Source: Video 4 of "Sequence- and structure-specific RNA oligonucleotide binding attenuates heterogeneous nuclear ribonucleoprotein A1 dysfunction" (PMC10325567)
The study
The authors use an optogenetic construct, OptoA1 (light-responsive Cry2PHR fused to full-length wild-type hnRNPA1 and mCherry), to control hnRNPA1 self-association with blue light in cultured human HEK293T cells. They test whether different added RNAs alter this.

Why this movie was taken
It is the HIV-1 IRES RNA condition, one of a set that also includes no treatment, transfection reagent alone, total HEK RNA and three RNA oligonucleotides. Cells expressing OptoA1 were transfected with in vitro transcribed IRES RNA (2.0, 1.0 or 0.5 µM in the study; the dose in this movie is not stated), then stimulated with 465 nm light for 240 min. Single panel, greyscale: mCherry signal, showing where OptoA1 is. Widefield live imaging, 40x oil objective. Images were taken every 5 min; the file has 25 frames, with a printed clock from 0 to 240 min. Scale bar 10 µm.

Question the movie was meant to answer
How does the distribution of OptoA1 in the cells behave over time under blue light when IRES RNA has been added?

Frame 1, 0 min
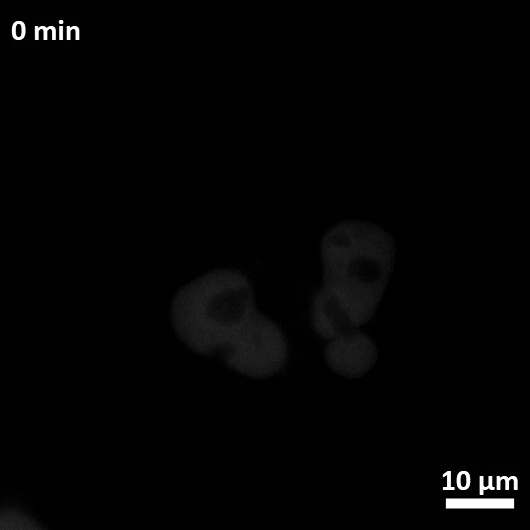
OptoA1 is spread evenly through the nuclei of these HEK293T cells, the expected resting state for an RNA-binding protein that is mostly dispersed. The mCherry signal is dim and smooth, with no resolvable clusters. It fills rounded or lobed bodies roughly 8 to 19 µm long, which I read as nuclei, some touching or overlapping. The darker holes inside several of them are probably nucleoli, which hnRNPA1 largely avoids, and the surrounding cytoplasm is almost invisible.

From other work, hnRNPA1 shuttles between nucleus and cytoplasm but is concentrated in the nucleus by transportin-mediated import through its M9 signal. There it binds pre-mRNA through two RRMs and an RGG region, while its low-complexity C-terminal domain makes weak, multivalent contacts that can drive condensation. Blue light makes Cry2PHR oligomerise, raising the local valency of the fused hnRNPA1 and favouring clustering.

The HIV-1 IRES RNA could shift that balance either way: by occupying RNA-binding surfaces and keeping the protein soluble, or by bridging several molecules and seeding clusters. Delivered RNA may also stay largely in the cytoplasm or endosomes, and it is unlabelled, so the movie reports only OptoA1's response. This frame is the baseline against which any light-driven clustering can be judged.

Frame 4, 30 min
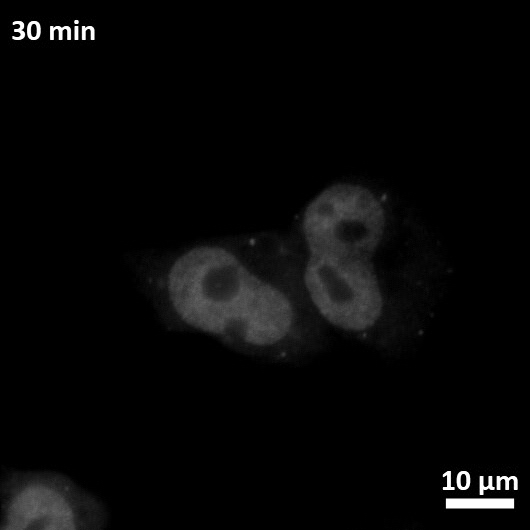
OptoA1 is now gathering into a few small cytoplasmic clusters while its nuclear pool stays dispersed. Sparse puncta, each under about 1 µm, already dot the cytoplasm at 20 min, when focus returns, and are a little more numerous by 30 min, some near the cell edges. The nuclei are only finely grained and the presumed nucleoli remain excluded.

Cry2 oligomerisation is probably raising hnRNPA1's valency enough to nucleate assemblies in the cytoplasm. In earlier work without added RNA, light-driven clusters of full-length OptoA1 also formed only in the cytoplasm, whereas a version lacking the RNA-recognition motifs formed nuclear clusters (PMC7998649). Abundant nuclear RNA is thought to keep hnRNPA1 soluble there (PMC13332015), which could explain the resistant nucleus. The puncta could instead be OptoA1 caught on delivered RNA complexes or in lysosomes, and without an RNA label this movie cannot separate these.

The nuclei are more than twice as bright as at 0 min and the cytoplasm is now visible. The nuclear edges are sharp at both times, so focus alone is an unlikely cause; new protein or mCherry maturation probably contributes, and faint puncta could have been missed at the start. The small round body that was separate at 0 min no longer is and was probably a lobe of its neighbour.

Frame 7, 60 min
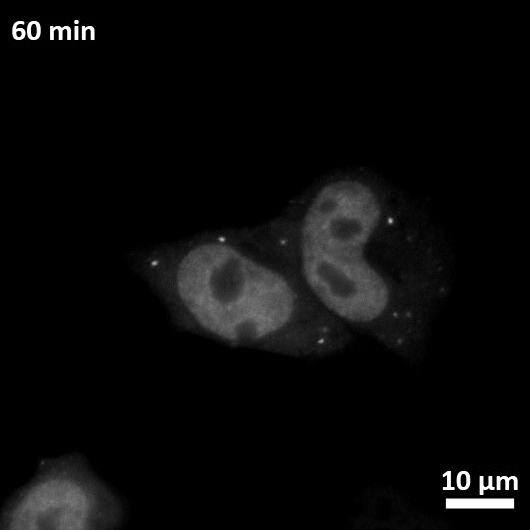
OptoA1 is building up in a few cytoplasmic clusters while its nuclear pool stays dispersed. The puncta are brighter than at 30 min but still sparse, roughly ten across the two central cells. They change position between time points, so they are mobile, and I cannot trace individual clusters or tell growth by recruitment from fusion. Continued Cry2 oligomerisation probably adds protein to existing assemblies faster than it nucleates new ones, though accumulation in lysosomes or on delivered RNA remains possible.

The nuclei also brighten gradually and show no clear clusters, so OptoA1 is not visibly draining from them into the cytoplasmic puncta. Ongoing synthesis or mCherry maturation could explain the rise, now more plausibly than refocusing alone.

The pair I read as touching nuclei now looks like one bent, lobed nucleus. Its concavity faces a region of cytoplasm poor in OptoA1, perhaps occupied by the centrosome and Golgi.

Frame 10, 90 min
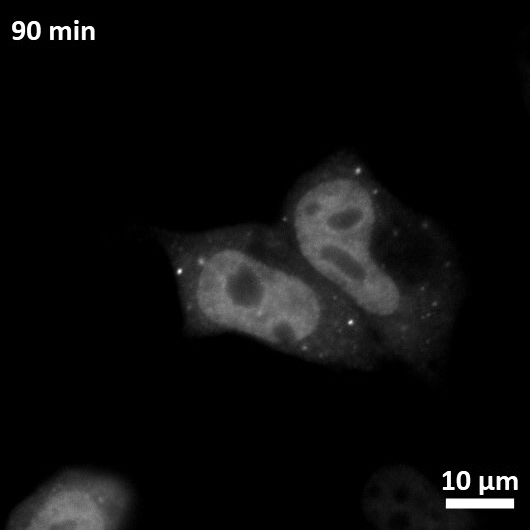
OptoA1 is forming more cytoplasmic clusters, and most of them stay small. The two central cells now hold roughly twenty or more puncta, up from about ten, with many faint ones alongside a few bright ones. Nucleation therefore seems to continue, which weakens my 60 min suggestion that protein mainly joins existing assemblies. A slightly brighter cytoplasm would favour this if it reflects a larger OptoA1 pool, though movement into focus could also reveal faint puncta.

The nuclei keep their dispersed OptoA1 and dark presumed nucleoli. A small spot appears over one nucleus at 80 min and is fainter at 90 min; in widefield it could be a cytoplasmic cluster above or below the nucleus.

The cells also remain motile. One retracts its pointed end, leaving a faint thread, as its nucleus shifts about 3–4 µm toward its neighbour, whose lobed nucleus narrows at one end. Cytoskeletal forces probably drive both changes, and cell movement may carry puncta along.

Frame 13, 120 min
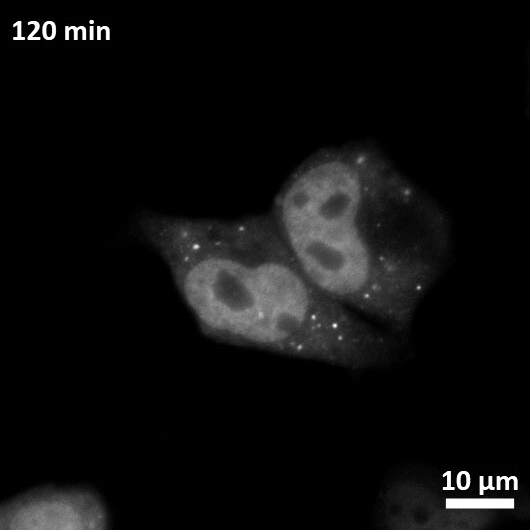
OptoA1 continues to collect in cytoplasmic clusters, with no sign that its nuclear pool is collapsing into them. By 120 min more of the puncta are distinctly bright, notably a group beside the lower central cell's nucleus, but they remain below about 1 µm. They shift between time points, so recruitment, fusion and movement into focus could all contribute; frequent fusion would probably have left fewer, larger bodies by now.

The spot over that nucleus now looks less like a passing cytoplasmic cluster: from 100 to 120 min it keeps its place near the smaller presumed nucleolus as the nucleus moves. It may be a rare nuclear cluster, or one held in an envelope fold.

Both nuclei are also reshaping, probably under cytoskeletal forces. One loses its narrow end and becomes bean-shaped, while the other acquires an indentation. The OptoA1-poor region beside the first appears round and sharply bounded at 110 min, so a large vacuole is an alternative to my centrosome–Golgi reading.

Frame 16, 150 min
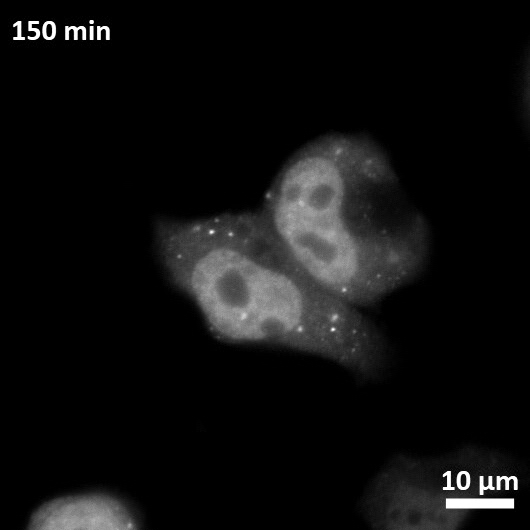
OptoA1's cytoplasmic clustering appears to be levelling off: the two central cells hold roughly as many bright puncta at 150 min as at 120 min, all still about 1 µm or less, while the nuclear pool remains mostly dispersed. Their arrangement keeps changing, and puncta drift in and out of focus, so slow formation could be balanced by dissolution, fusion or loss from view.

The lower central nucleus keeps its spot between the two presumed nucleoli throughout this interval, even as its upper indentation smooths out. That strengthens the case for a nuclear cluster, although an envelope fold remains possible. The neighbouring nucleus shows a fainter spot between its upper nucleoli at 130 and 150 min but not clearly at 140 min, so it may be a second, marginal cluster or cytoplasmic signal.

The lower cell draws in its tapered end and its neighbour rounds up, probably through actomyosin contraction. Thicker cell bodies may brighten the cytoplasm somewhat, but they do not explain why the nuclei and the total signal of the two cells also gain about 17% in these 30 minutes. OptoA1 is therefore probably still accumulating, by synthesis or mCherry maturation, without a matching gain in visible clusters.

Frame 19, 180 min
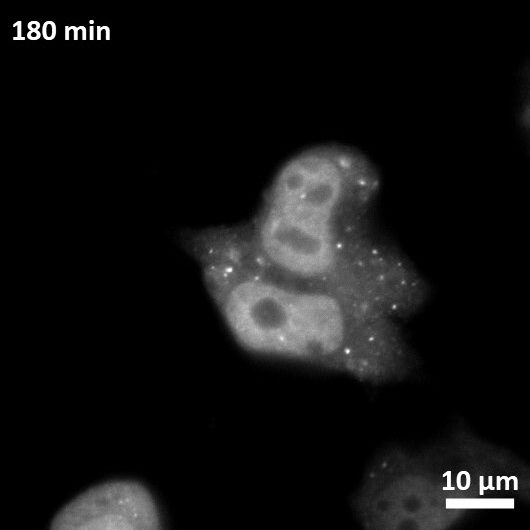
OptoA1 is still forming or enlarging clusters in the cytoplasm, so my 150 min "levelling off" was premature, at least for the upper central cell. Its cytoplasm beside the lower nuclear lobe gains distinct puncta through this interval, reaching about ten by 180 min, though some may simply have moved into focus. The clusters remain about 1 µm or less, some close together without coalescing into large bodies.

Both central nuclei keep a largely dispersed pool. The upper nucleus now holds its spot between the same two presumed nucleoli from 150 to 180 min as it shifts, and the lower one keeps its spot too, which favours rare nuclear clusters over passing cytoplasmic ones.

The lower nucleus moves roughly 5 µm, probably under cytoskeletal forces. The OptoA1-poor region beside the upper nucleus opens at the cell edge and becomes a notch, weakening the centrosome–Golgi and vacuole readings; thin cytoplasm or an indenting, non-expressing neighbour is more likely.

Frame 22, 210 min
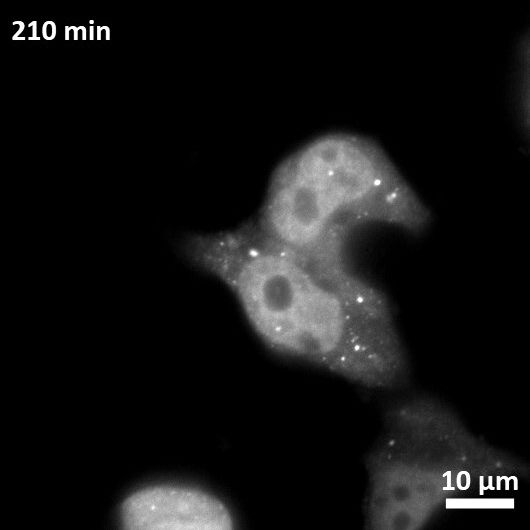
OptoA1's cytoplasmic clusters thin out and then partly return as the cells contract around them: bright puncta in the two central cells fall from about twenty at 180 min to under ten at 200 min, then recover to about fifteen at 210 min. A dip that reverses so soon fits movement out of focus and crowding better than lasting dissolution or consolidation.

Near the tapered end of the lower cell, several close puncta at 190 min give way to one compact bright body by 200 min, which persists at 210 min. Its centre is saturated, and its measurable light does not exceed that of the group it replaces. Coalescence is possible, but tight packing below the resolution limit, gathering of lysosomes, or loss of some members from focus would look similar.

The cytoplasm that held many puncta beside the upper nucleus withdraws mostly between 190 and 200 min, leaving a smooth concave edge that suggests actomyosin tension between adhered ends. Its puncta are probably carried inward, merged or lost from focus. A cleft at the cell edge still separates this cytoplasm from the lower cell at 190 min, so it most likely belongs to the upper cell, although no boundary is visible deeper in.

Both nuclear spots keep their places beside the presumed nucleoli even as the upper nucleus bends, strengthening the nuclear-cluster reading. The surrounding nuclear OptoA1 remains largely dispersed.

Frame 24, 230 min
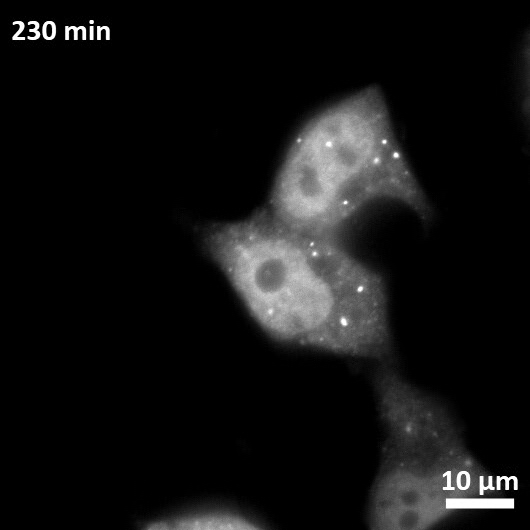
OptoA1 clustering shows no clear net change over these twenty minutes, while most of the nuclear pool stays dispersed: the two central cells hold roughly ten to seventeen bright puncta at each time point, varying as focus shifts. In the lower central cell, a scatter of small puncta at 210 min gives way to a bright, two-lobed body at 220 min and a compact one, about 1–1.5 µm, at 230 min. That sequence could be local fusion, though close packing or loss of small puncta from focus could mimic it. The compact body at the tapered end is not clearly retained at 220 min; it may have moved, left focus or dissolved.

Both nuclear spots keep their places beside the presumed nucleoli, the upper one brighter at 230 min and the lower one fainter, perhaps only through focus.

The upper cell extends a pointed end roughly 7 µm outward, probably by protrusion and traction, while its opposite tip stays anchored. Its nucleus follows by about 4 µm and partly straightens, suggesting that the bend reflected cell shape. A weakly expressing neighbour, with small cytoplasmic puncta of its own, reaches the lower cell's trailing end: a dim gap at 210 min is bridged by continuous signal at 220 and 230 min. The two cells probably make contact, though widefield imaging cannot exclude overlap.

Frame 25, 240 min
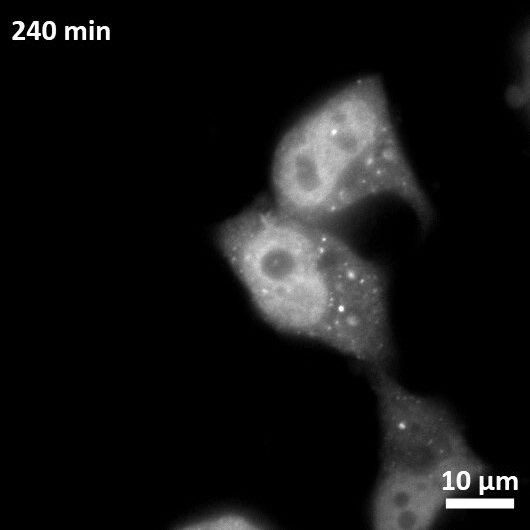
OptoA1 ends the four hours as many small cytoplasmic clusters beside a largely dispersed nuclear pool. In the lower central cell, numerous faint puncta are visible again around one compact bright cluster, while other clusters appear as soft discs or halos, as bodies above or below focus do. The apparent merging at 220–230 min was therefore probably at least partly a focus effect, and fusion remains unproven. The upper cell's bright edge puncta likewise give way to dimmer, softer ones, so this need not be dissolution.

Both nuclear spots remain beside their presumed nucleoli, supporting rare nuclear clusters. The lower cell pulls in its tapered end by about 5 µm, probably through actomyosin contraction, while its trailing end stays joined in the image to the weakly expressing neighbour by a narrow neck.

Overall, light-driven assembly is limited and mainly cytoplasmic. In the study's no-treatment and transfection-reagent movies, OptoA1 also clusters in the cytoplasm and stays diffuse in the nucleus, but its largest clusters reach roughly 2–4 µm, some by 90 min; none grow that large in the two central cells here. This fits IRES RNA restraining cluster growth, perhaps by occupying hnRNPA1's RNA-binding surfaces. It does not establish it: each movie is one field, cells start with different cytoplasmic OptoA1, and some untreated cells also barely cluster.

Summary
OptoA1 couples blue-light-driven Cry2 oligomerisation to hnRNPA1's RNA-binding and low-complexity regions, so light should favour clustering, while RNA could restrain or seed it. At 0 min OptoA1 was dim, nuclear and smooth, and largely excluded from presumed nucleoli. By 20–30 min sparse cytoplasmic puncta were visible. The two central cells held about ten by 60 min and twenty or more by 90 min. Bright puncta roughly doubled again by 120 min, then fluctuated to 240 min without clear further net gain, most staying below about 1 µm and a few reaching about 1.5 µm. Focus and cell shape affect these counts, and fusion is not established. The nuclear pool stayed mostly dispersed, apart from a persistent spot in the lower central nucleus, first seen at 80 min and steady from about 100 min, and one in the upper nucleus from about 150 min. From 20 to 240 min, nuclear signal rose about threefold and the two cells' total signal about fourfold. Refocusing or rounding cannot readily explain this, so OptoA1 probably kept accumulating through synthesis or mCherry maturation. The cells remained motile, changing shape and shifting their nuclei, probably through actomyosin forces, and a weakly expressing neighbour reached the lower cell by about 220 min.

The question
With IRES RNA added, OptoA1 remains mainly nuclear and dispersed while a small fraction gathers into many small, mobile cytoplasmic clusters. The 0, 60, 120 and 240 min frames show this course; 150, 210 and 240 min also show the rare nuclear spots. The movie answers clearly where visible clusters form, but only partly how they change, because focus varies, the 0 min image is very dim, and few cells are followed. In the study's no-treatment and transfection-reagent movies, the largest cytoplasmic clusters reach roughly 2–4 µm, some by 90 min, and that does not happen in the central cells here. The comparison favours IRES RNA restraining cluster growth. It is not proof: there is one field per condition, the dose here is unknown, cells begin with different cytoplasmic OptoA1, and untreated cells differ widely among themselves. Showing that light caused the clusters would also need IRES-treated cells kept without blue light.

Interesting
Visible clusters favour the cytoplasm although OptoA1 is more concentrated in the nucleus. The added RNA need not cause this bias: the untreated movie shows it too, and earlier work saw full-length OptoA1 cluster only in the cytoplasm, but saw nuclear clusters without the RNA-recognition motifs (PMC7998649). Nuclear RNA buffering is a likely explanation, though delivered RNA or lysosomes could still add to the cytoplasmic puncta. Labelled IRES RNA, LAMP1 and G3BP1 markers, and an RNA-binding point mutant would separate these.

In both central nuclei, a spot holds its place beside presumed nucleoli while the nucleus moves and bends. It may be an assembly anchored at a perinucleolar or other nuclear body. I am fairly confident that it persists, less that it lies inside the nucleus. Confocal stacks with lamin, fibrillarin and nuclear-body markers would test this.

Puncta remain small, and close ones do not obviously merge, even as the OptoA1 supply keeps rising. In test-tube work, abundant RNA suppresses hnRNPA1 condensation by drawing the protein into nanoscale protein–RNA clusters (PMC13332015), so IRES RNA could cap growth in a similar way. The puncta could instead be gel-like or enclosed by membranes. Confidence is low because of sparse time sampling and focus drift. Fast volumetric tracking, FRAP and a light-off period would test fusion, exchange and reversibility.

